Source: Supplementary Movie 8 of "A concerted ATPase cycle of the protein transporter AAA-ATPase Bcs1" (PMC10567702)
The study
Bcs1 is a ring of seven identical subunits in the inner mitochondrial membrane that uses ATP to move a folded protein, the Rieske iron-sulfur protein, from the matrix to the intermembrane space (IMS). The authors put purified mBcs1 (made in Pichia pastoris yeast) into lipid membranes, lay these on mica and image them in buffer at ambient temperature with high-speed atomic force microscopy (HS-AFM), with different nucleotides.

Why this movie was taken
Other movies view the large matrix side; this one views the opposite, IMS side with ATP present (concentration not given for this movie). There is no fluorescent marker: colour shows surface height, dark brown low and bright or white high. The small round protrusions on the membrane patch are the IMS faces of single Bcs1 complexes. The paper does not identify the large white areas. Single panel, image size 100 nm, 300 x 300 pixels, 1 frame per second, clock from 1 to 348 s. Scale bar 20 nm.

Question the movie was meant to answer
Does the shape of the IMS face of individual Bcs1 complexes change over time in the presence of ATP, and if so, how, how often and for how long?

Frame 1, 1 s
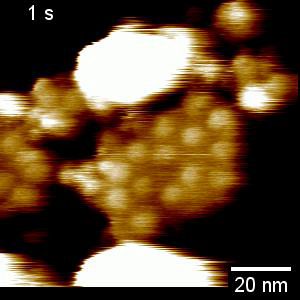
Each small round protrusion on this membrane patch is the IMS face of one Bcs1 complex, a ring of seven identical AAA ATPase subunits. The bulky ATPase domains lie on the matrix side, probably hidden here against the mica, so the probe touches only the compact end where the transmembrane helices emerge. In mitochondria, Bcs1 passes the already folded Rieske protein through the inner membrane for assembly into respiratory complex III. In known structures, nucleotides reshape the matrix and membrane cavities, and an airlock of two seals has been proposed, although alternating opening of the seals has not been shown. By cryo-EM the mouse IMS seal is only about 0.9 nm wide with ADP and 1.3 nm in an ATP state (PMC11143374), too narrow for this probe to resolve. A change on this side should therefore appear as altered cap height or width rather than as a visible pore.

At 1 s, roughly a dozen complexes crowd the central patch, often about 10 nm apart. Most present a rounded cap about 6–8 nm wide at its base. Some caps stand taller than others, which may reflect different conformations or uneven seating in the membrane. At the patch's narrow tip, taller, irregular, streaked material may be mobile or loosely held protein. One frame cannot assign nucleotide states; these shapes are the baseline for following each complex.

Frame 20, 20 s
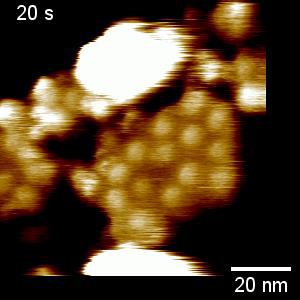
The complexes keep their neighbours and spacing over these 20 s, so close packing or contact of their matrix domains with the mica probably holds them, and each IMS face can be followed individually. Most caps stay much the same height, and the low cap in the patch's lower middle stays low, which suggests a stable state or seating in the membrane.

Two complexes are less steady. The lower right-edge cap, diffuse at first, rises over about 12–16 s into a distinct cap. The cap just left of the array's middle row changes from frame to frame, tall at 8–9 s and clearly lower at 10 s, while its neighbours hold. Small up-and-down motion of single IMS faces is possible, but the edge complex borders streaked membrane and neither change can be tied to ATP turnover.

The protein at the narrow tip is much less settled, changing outline and height every few seconds, as expected for loosely held protein at a membrane edge. The adjoining complex had a tall side lobe until 17 s, which is much lower at 20 s. This could be a conformational change or mobile neighbouring material shifting away; it must persist to count.

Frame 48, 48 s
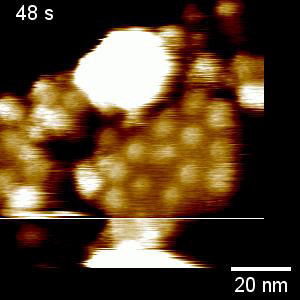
The lower right-edge complex shows the clearest change in the packed array: from about 24 s its IMS face stands roughly half again as tall as in the first 12 s and is broader, and it stays so through 48 s. A lasting rise of one cap while its neighbours hold could be a conformational step, or a tilt, since this complex sits at the membrane edge. The other packed caps remain in place, and the low one stays low apart from slight filling. The cap in the middle row keeps flickering from frame to frame.

One small cap at the upper edge, facing the large tall mass, has become lower and less distinct by 48 s, but that mass also shifts shape, so masking or a height-levelling effect is as likely as a conformational change.

The protein at the narrow tip switches repeatedly, tall at 25, 34, 43 and 48 s but lower at 29 and 39 s. Its neighbour's side lobe also returns by 29 s, so its drop at 20 s was not lasting. Probably this is loosely anchored protein rocking at the membrane edge; ATP-driven cycling is not excluded. The tall protein on the left patch at 48 s adjoins a scan disturbance, so it needs confirmation.

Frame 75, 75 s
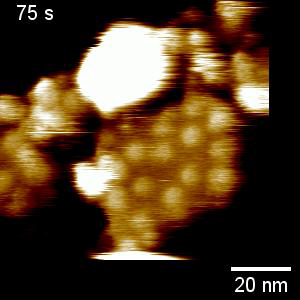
The lower right-edge complex sinks back: its IMS face stays tall until about 60 s, then from 62 s is about a quarter lower and stays there to 75 s, while most other caps keep their height. It has thus been low, high for over half a minute, and low again. A slow two-level change of one IMS face would look like this, but so would an edge complex rocking in the membrane. The other packed complexes keep their places and neighbours. The upper interior complex, the one between the upper tall mass and the middle row, is still a normal rounded cap. The small upper-edge cap stays indistinct beside the tall mass, leaving its cause unresolved.

At the left tip, the protein is tall apart from a dip at 60 s. By 71 s the tall region spreads with streaks over the adjoining complex's side lobe, and at 75 s it still covers part of it. This probably reflects loose protein leaning onto or contacting its neighbour, though a conformational change in that neighbour is possible.

The tall protein on the left patch is gone by 53 s, so it was brief or part of the scan disturbance. A rounded protrusion at that patch's edge at 53 s becomes streaky and then fades, as expected for weakly held protein.

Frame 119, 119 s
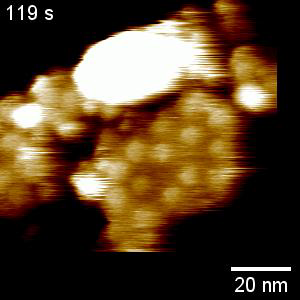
The upper interior complex loses its cap in this interval. It is still a normal rounded IMS face at 75 s, falls from about 77 s, partly recovers around 92–95 s, and by 104 s is a low dome at less than half its earlier height; at 119 s it remains low. Its neighbours lose only about a fifth of theirs, so poorer tracking cannot explain all of it. The irregular fall suggests sinking or tilting of the complex in the membrane near the upper tall mass, or a lasting conformational change; nothing here reports which. The low cap in the lower middle stays low, so its slight filling at 75 s was not a switch. The upper right corner cap is somewhat lower at 112–119 s, within the noise of its streaked edge.

The left-tip protein is lower and streaked at 90 s and tall again from 104 s. Its neighbour's rounded cap reappears once uncovered, supporting overlap by loose protein rather than a lasting change in that neighbour.

Outside the packed array, the large tall mass elongates toward the neighbouring mobile protein and appears to join it by about 104 s, by spreading, aggregation or poorer tracking of tall material. On the left patch, a tall particle seen from 97 s persists to 119 s; its identity is unknown.

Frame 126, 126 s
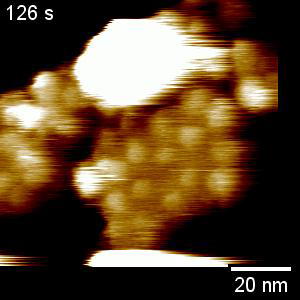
One interior complex flickers strongly while its neighbours hold. The middle-row cap near the array's centre is distinct at 119 s, lower and blurred at 120–121 s, clearer by 123 s, then low again at 125 s, each time losing about half its height or more within one or two seconds. The taller cap beside it stays steady, and the complex lies away from the mobile edges, so brief drops of its IMS face are plausible. It has flickered like this since the start, and the changes are no longer than a frame or two, so real motion faster than the scan cannot be separated from poor tracking of a soft cap; ATP cannot be assigned as the cause.

The upper interior complex stays sunken. The upper-right corner complex is tall at 123–126 s, so its slight drop was not lasting. The low complex stays low. In the narrow lower extension, the cap fades by 125–126 s, probably because scanning beside a very tall mass disturbs tracking. That mass, previously only a thin line, appears as the scan area shifts, so its arrival or growth cannot be inferred.

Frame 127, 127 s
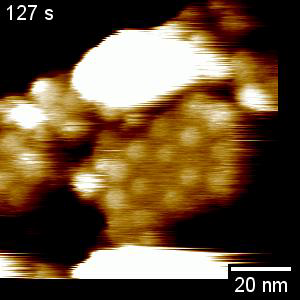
Most packed complexes keep closed-looking IMS faces over this second, but two neighbours on the right side of the array change in opposite directions. The interior cap, faint at 126 s, is now a distinct rounded dome, while the tall cap beside it at the membrane edge has become lower and more diffuse. Because nearly the same scan lines cross both, a uniform height-levelling error would not explain opposite shifts. Small conformational changes or tilting of each complex are possible, but a single-frame step is no larger than earlier flicker, and poor tracking could still blur the edge complex. Neither opens a visible pore, and nothing ties the changes to ATP hydrolysis or to coupling between the two.

The low complex in the lower middle stays low. The left-tip protein retracts from its neighbour, exposing that complex's cap and side lobe again, which further supports overlap by loose protein. The lower tall mass looks larger mainly because the scan area has shifted again.

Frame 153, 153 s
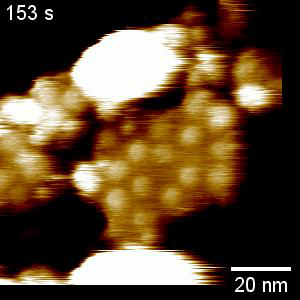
The packed complexes hold their places through these 26 s, and over 150–153 s nearly all their caps become distinct together after a dull spell. The low lower-middle cap, almost level with the membrane at 145–150 s, returns by 151–152 s, and the two right-side neighbours that shifted oppositely at 127 s are both rounded. Unrelated complexes would not switch in unison, so better probe tracking is the likely cause, which weakens part of the earlier flicker as evidence for conformational change. The upper interior complex does not regain its former height with the others at 153 s, so its sinking was not merely poor tracking. The faint dimple in the lower-extension cap is too slight to call a pore.

Both tall masses also contract at 153 s, and the upper one separates from the neighbouring protein. The joining seen by 104 s was therefore probably exaggerated by poor tracking, not lasting aggregation.

The left-tip protein is lower, streaked and spread toward its neighbour at 136 s, then tall again from 140 s and compact by 149–153 s, consistent with loose anchoring. On the left patch, additional tall material appears by 149 s and persists; its identity is unknown.

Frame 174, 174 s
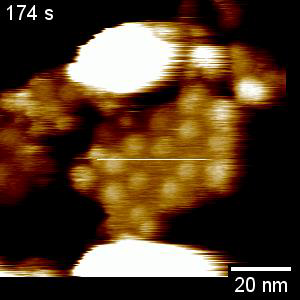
The upper interior complex partly rises and sinks again. Over about 156–163 s its IMS face regains roughly two thirds of its early height, near normal at 160 s, and it is a low dome again from 164 s. The complex is therefore still present and its low position is not irreversible; tilting or vertical movement in the membrane, or a slow conformational change, could do this. The other packed complexes keep their places. At 174 s, caps on the array's right edge look slightly taller while those toward the left look lower; this graded shift suggests a change in image levelling or membrane tilt, not switching by individual complexes.

The left-tip protein stays tall but streaky through 167 s, is lower at 171–172 s, rises at 173 s, and at 174 s forms a rounded cap close in size and height to its packed neighbours. Its shape suggests that it may itself be a Bcs1 complex at the membrane edge, previously tilted up or carrying loose material. It was already low at 172 s, before the left side dimmed, so levelling alone does not explain it, but it has not settled.

On the left patch, the tall particle persists through 173 s and is gone at 174 s, when the whole patch also drops, so its loss needs confirmation.

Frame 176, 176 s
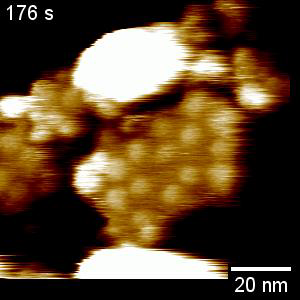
The left-tip protein had not settled into the closed-looking cap seen at 174 s. Within one second it is tall again, and at 175–176 s it merges with its neighbour's side lobe, which also stands higher than at 174 s. The packed caps close by change much less, so levelling alone cannot explain the jump. A loosely anchored edge protein rocking up or catching loose material remains most likely. If it is a Bcs1 complex, its low state was brief, but this does not show an ATP-driven step.

The left patch regains its height, and a tall particle is back at about its former site. My suggestion at 174 s that the particle had detached is therefore probably wrong; only a lower protrusion showed there during the disturbed scan.

The packed complexes keep their places and closed-looking IMS faces, with no lasting pore. The upper-right corner cap is softer at 176 s, but its edge is streaked, so this is no clear conformational change.

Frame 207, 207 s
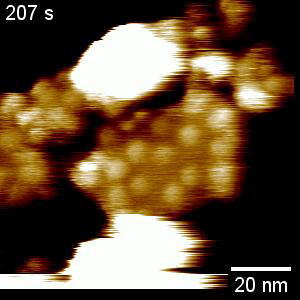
The membrane's lower extension is the site of the largest change. Its complexes are still uncovered at 206 s, but at 207 s the lower tall mass has advanced over them and reaches the edge of the packed array, all within one second. The array itself barely moves, so a scan shift cannot explain this as it did before. The mass may be loosely held membrane or aggregated protein sliding or folding over; so sudden a move may be helped by the probe. The buried part can no longer be followed, and the dimmer cap just beside the mass probably reflects impaired tracking rather than a conformational switch.

The other packed complexes hold their places. The upper interior complex stays sunken, and the low one stays low. The left-tip protein is low at 181 s, higher by 191 s, split into lobes at 202 s and taller again at 207 s. This irregular course fits loose anchoring better than a defined ATP-driven step. The tall particle on the left patch has fallen to a low protrusion, but it recovered from a similar drop earlier.

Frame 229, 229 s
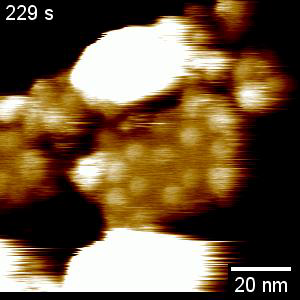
The packed complexes still rest with closed-looking IMS faces, holding their places with no lasting pore. The cap beside the lower mass, dim at 207 s, is distinct again from 211 s once that mass draws back slightly, which supports impaired tracking rather than a conformational switch. At 229 s the interior cap next to the tall right-edge complex is faint while that neighbour stays tall. A small drop of its IMS face is possible, but it was already faint at 222 s and clearer at 225 s, so this is within the flicker.

The lower mass keeps covering the membrane extension in every frame checked, so its advance was more than a one-frame disturbance. Streaked tall material also appears to its left, probably loosely held.

The left-tip protein is lower and lobed at 211 s, tall at 218 s, a low arch joined to its neighbour at 222 s, and tallest at 229 s. These irregular shapes continue to favour loose anchoring over a repeated two-state, ATP-driven step.

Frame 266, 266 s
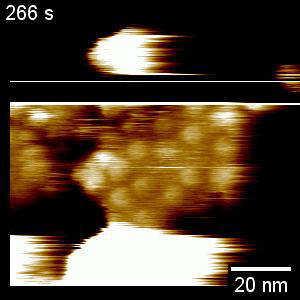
The packed complexes hold their places through these 37 s. The interior cap beside the tall right-edge complex, faint at 229 s, recovers gradually and is distinct again from about 247 s through 266 s, so its dimming was reversible. Near the upper edge, a low dome beside the small cap is visible in most clear frames: this is the upper interior complex, which carried a normal cap in the first minute and has stayed sunken since about 100 s apart from a partial rise near 160 s. It is therefore a complex that changed height and stayed low, not one that was always seated low. Why it sank is not reported by the images; closeness to the tall mass makes tilting or sinking of the membrane there a reasonable guess.

The left-tip protein is lower at 235 s, tall at 241 s, and a rounded cap at 247 s. It is still low at 254 s, then rises again by 260 s together with its neighbour's side lobe. The cap form strengthens the idea that it is an edge-bound Bcs1 complex, but its irregular course still favours rocking over ATP-driven steps.

At 266 s a scan interruption cuts off the upper tall mass and nearby protein, so their apparent loss is not detachment. The upper-right corner complex lies below the cut and is still tall.

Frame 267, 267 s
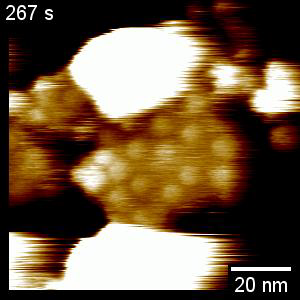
The array loses a member in this one second. The upper-right corner complex, a tall cap followed since the first frame and still tall at 266 s, is gone at 267 s, and the membrane edge beneath it is cut back, so the complex probably left together with some of its lipid. The loss coincides with the scan interruption, so the probe may have torn it away; a corner complex also has fewer neighbours and less lipid to hold it. The remaining packed complexes are in place beside the same neighbours, and the upper interior complex is again a low dome.

The upper tall mass and nearby mobile protein are back, confirming that their absence at 266 s was not detachment. The tall body beyond the upper-right margin was already there before the interruption; at 267 s it is taller, larger and has shifted outward by several nanometres, and a small low particle is new beside it. Either could contain the lost complex, but they cannot be matched. The left patch's tall particle drops to a low protrusion, so poor tracking just after the interruption may have exaggerated some heights.

The left-tip protein is slightly taller, within its usual irregular rocking.

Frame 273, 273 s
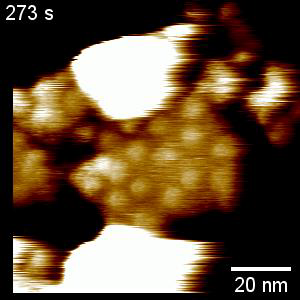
The packed complexes still present closed-looking IMS faces, with no lasting pore. One right-edge complex, the lower of the two there, keeps a distinct tall cap through 272 s, then is lower and diffuse at 273 s, while the nearby interior cap stays clear. It did much the same at 127 s and recovered, so a brief drop of its IMS face or a tilt at the membrane edge is possible, but one frame cannot separate these from poor tracking.

Beyond the upper-right margin, the compact particle stays near its 267 s site but becomes lower and streaked, and the neighbouring mobile protein thins from 268 s. The upper tall mass also narrows on that side, and the cap beside it becomes clearer. Improving tracking after the interruption probably contributes, although loose protein is still changing shape.

The left-tip protein sinks by 273 s into separate lobes in an arch with its neighbour, as at 222 s, again favouring loose anchoring. On the left patch, two tall spots grow by 273 s; their identity is unknown.

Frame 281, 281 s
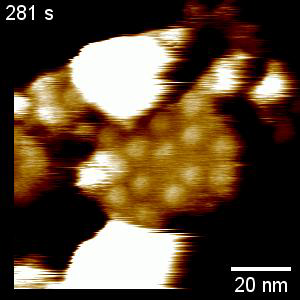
The lower right-edge complex stays low for several seconds: diffuse at 273 s, it remains about a third lower than before, and slightly narrower, until 279 s and is a more distinct cap at 280–281 s. Over the same seconds the interior cap beside it becomes taller, so a uniform loss of tracking cannot explain the dip. A slow drop of one IMS face, or a tilt at the membrane edge, remains possible; nothing shows coupling between the two. The upper interior complex stays a sunken dome, and the upper-right corner site remains empty. The other packed complexes keep their places.

The left-tip protein is much faster: it is taller at 274 s, lower and joined to its neighbour in an arch at 276–278 s, lobed at 280 s and a tall, streaked mass covering part of that neighbour at 281 s. These second-scale, irregular changes again fit loose anchoring.

Beyond the upper-right margin, the mobile protein grows taller and its small side knob is hardly separable by 281 s, while the compact particle becomes rounder. Both probably remain tethered, since neither leaves its site. The lower mass draws in on its right side from 278 s, but still covers the membrane extension.

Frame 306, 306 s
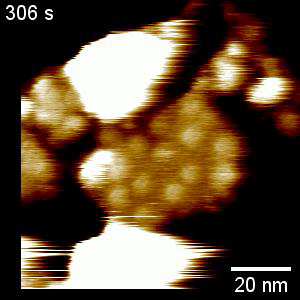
One complex in the upper-left part of the array, beside the left tip's neighbour, drops by about half. Its cap had stood steady for most of the movie; it flickers low at 288 s and over 290–294 s, then from 295 s stays a low dome through 306 s. Caps on the far side of the array keep their height, and this drop is larger and longer than any earlier dip of this complex, so simple flicker does not account for it. Its IMS face may have dropped, or the complex may have tilted or sunk. The neighbouring middle-row cap also looks faint at times, but it keeps its usual frame-to-frame flicker. The lower right-edge cap is distinct at 306 s.

The left-tip protein stays tall at every time checked, but by 306 s it is compact and its neighbour's side lobe is exposed again, as expected if loose protein had overlapped it at 281 s.

Beyond the upper-right margin, the mobile protein's side knob is separable from 285 s and a distinct rounded lobe by 306 s; its parts probably shift while staying tethered. The protein beside the upper tall mass fills out into rounded lobes by 306 s, perhaps rearranging or being tracked better.

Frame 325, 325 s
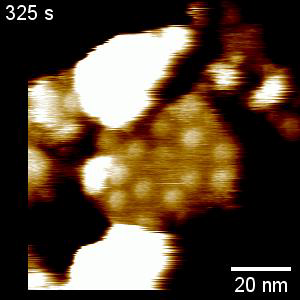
Two complexes change height and come back in this interval. The upper-left cap that had dropped by 295 s stays low until about 318 s, then climbs and is distinct again by 325 s, so it was down for roughly 25 s. The lower right-edge cap, tall until 312 s, is low and diffuse from 313 to 321 s apart from one tall frame at 320 s, then stands at about twice that height from 322 s. Neighbouring caps do not follow either course. These are the clearest reversible changes so far, and the second behaves almost like switching between two levels; tilting remains possible, especially at the membrane edge, and no pore is resolved. The middle-row cap near the array's centre almost sinks into the background at 325 s, having been clear at 324 s, in keeping with its flicker.

The left-tip protein stays tall but keeps changing outline: it is streaked at 312 s, two-lobed at 315 s, and curved around its neighbour's exposed cap by 325 s. This again fits loose anchoring.

Beyond the upper-right margin, the mobile protein's side knob sinks by 315 s and stays low, so the rounded lobe at 306 s was temporary. The upper tall mass extends a tall tip from 319 s, while the lower one draws in on its right side. Both probably deform while staying in place.

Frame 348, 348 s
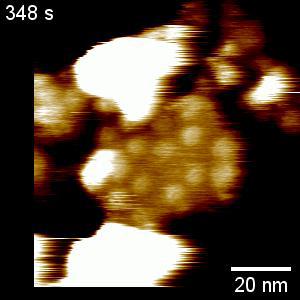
The packed complexes that remain keep their neighbours to the end, but the array is not as it began: the upper-right corner complex has been missing since 267 s, and the upper interior complex is still a low dome at about a third of its first-minute height. The upper-left cap that recovered by 325 s stays up to about 332 s, then declines again and is partly lowered by 344–348 s. The middle-row cap near the centre is visible again at 333–340 s and at 348 s, but still flickers. The lower right-edge cap mostly stays tall. With ATP present, single IMS faces thus change height at different times and speeds, without a shared rhythm or a resolved pore; the narrow IMS seal would not be resolved here in any case. The lowermost left cap is streaked from 344 s, probably from poor local tracking.

The upper tall mass draws back from the array abruptly, partway through the 333 s scan, then pushes a narrow finger onto its edge by 344 s, as expected for a soft, loosely attached body; the probe may help move it. The left-tip protein splits into two lobes at 337–340 s, then fuses and partly covers its neighbour by 348 s, again fitting loose anchoring.

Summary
Bcs1 is a seven-subunit AAA ATPase that moves folded Rieske protein from the matrix to the IMS. Here its compact IMS faces are exposed, while the ATPase domains are probably hidden against the mica. About a dozen complexes form a packed array and most keep their places for 348 s, but several IMS faces change height, each at its own time.

The upper interior complex sinks between about 77 and 104 s, partly rises near 160 s, and ends at about a third of its early height. The lower right-edge cap is low until about 12 s, tall at 24–60 s, lower afterward, and dips at 273–279 and 313–321 s. An upper-left cap drops by half from 295 to about 318 s and recovers. One middle-row cap flickers from frame to frame throughout. Caps also dull together at about 120–150 s, which is probably poorer tracking.

The upper-right corner complex disappears between 266 and 267 s and the membrane edge there is cut back. The left-tip protein changes irregularly, the lower tall mass covers the membrane extension from 207 s, and the upper one pushes a finger onto the array by 344 s; these bodies behave as soft or loosely held material.

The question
Yes, the apparent shape of single IMS faces changes with ATP present, mainly as a rise or fall of the cap; whether ATP causes it is not settled by this movie. Taller caps also look wider at a fixed level: the lower right-edge cap measures about 6.6 nm when tall and 5.1–5.5 nm when low. Width at half height stays nearly constant (about 5.6–6.2 nm), so the widening mostly follows height. The timing is irregular. Slow low spells last about 7 s, 9 s and 25 s in two complexes and over 200 s in another. The middle-row cap has no memory from one frame to the next, so any real motion there is faster than 1 s. No common rate or clean two-level distribution emerges, except that the right-edge cap jumps between about half and full height at 319–322 s.

The nucleotide-free companion movie shows an array with the same layout. There too, some caps drift slowly by a third to a half, and the right-edge cap is just as variable. Only the middle-row flicker (about 14% of cap height against 9%) and the two deepest drops exceed it, so tilting and tracking remain strong alternatives. From other work, the IMS seal is about 0.9 nm wide with ADP and 1.3 nm in an ATP state, and earlier AFM is said to show it moving up and down during turnover (PMC11143374). A pore that narrow would not be resolved here.

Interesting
First, the upper interior complex sinks while neighbours hold, stays down, yet is nearly normal for a moment at 160 s. I am confident of the change, not of its cause: a long-lived conformation, tilting, or sinking of the membrane beside the tall mass. Imaging a patch with no tall mass nearby, with and without ATP, would separate these.

Second, the middle-row cap flickers more than any other interior cap, and its frame-to-frame height is independent of its neighbours. It may be a complex cycling faster than the scan, or a soft cap tracked poorly; I have moderate confidence in the flicker and low confidence in the cause. Repeatedly scanning one line across it would give millisecond dwell times.

Third, the corner complex is lost within one second during a scan interruption. I am sure of the loss and its time; the probe may have removed it. Loss rates at edge and interior sites under different scan forces would test whether fewer neighbours make edge complexes leave more easily.

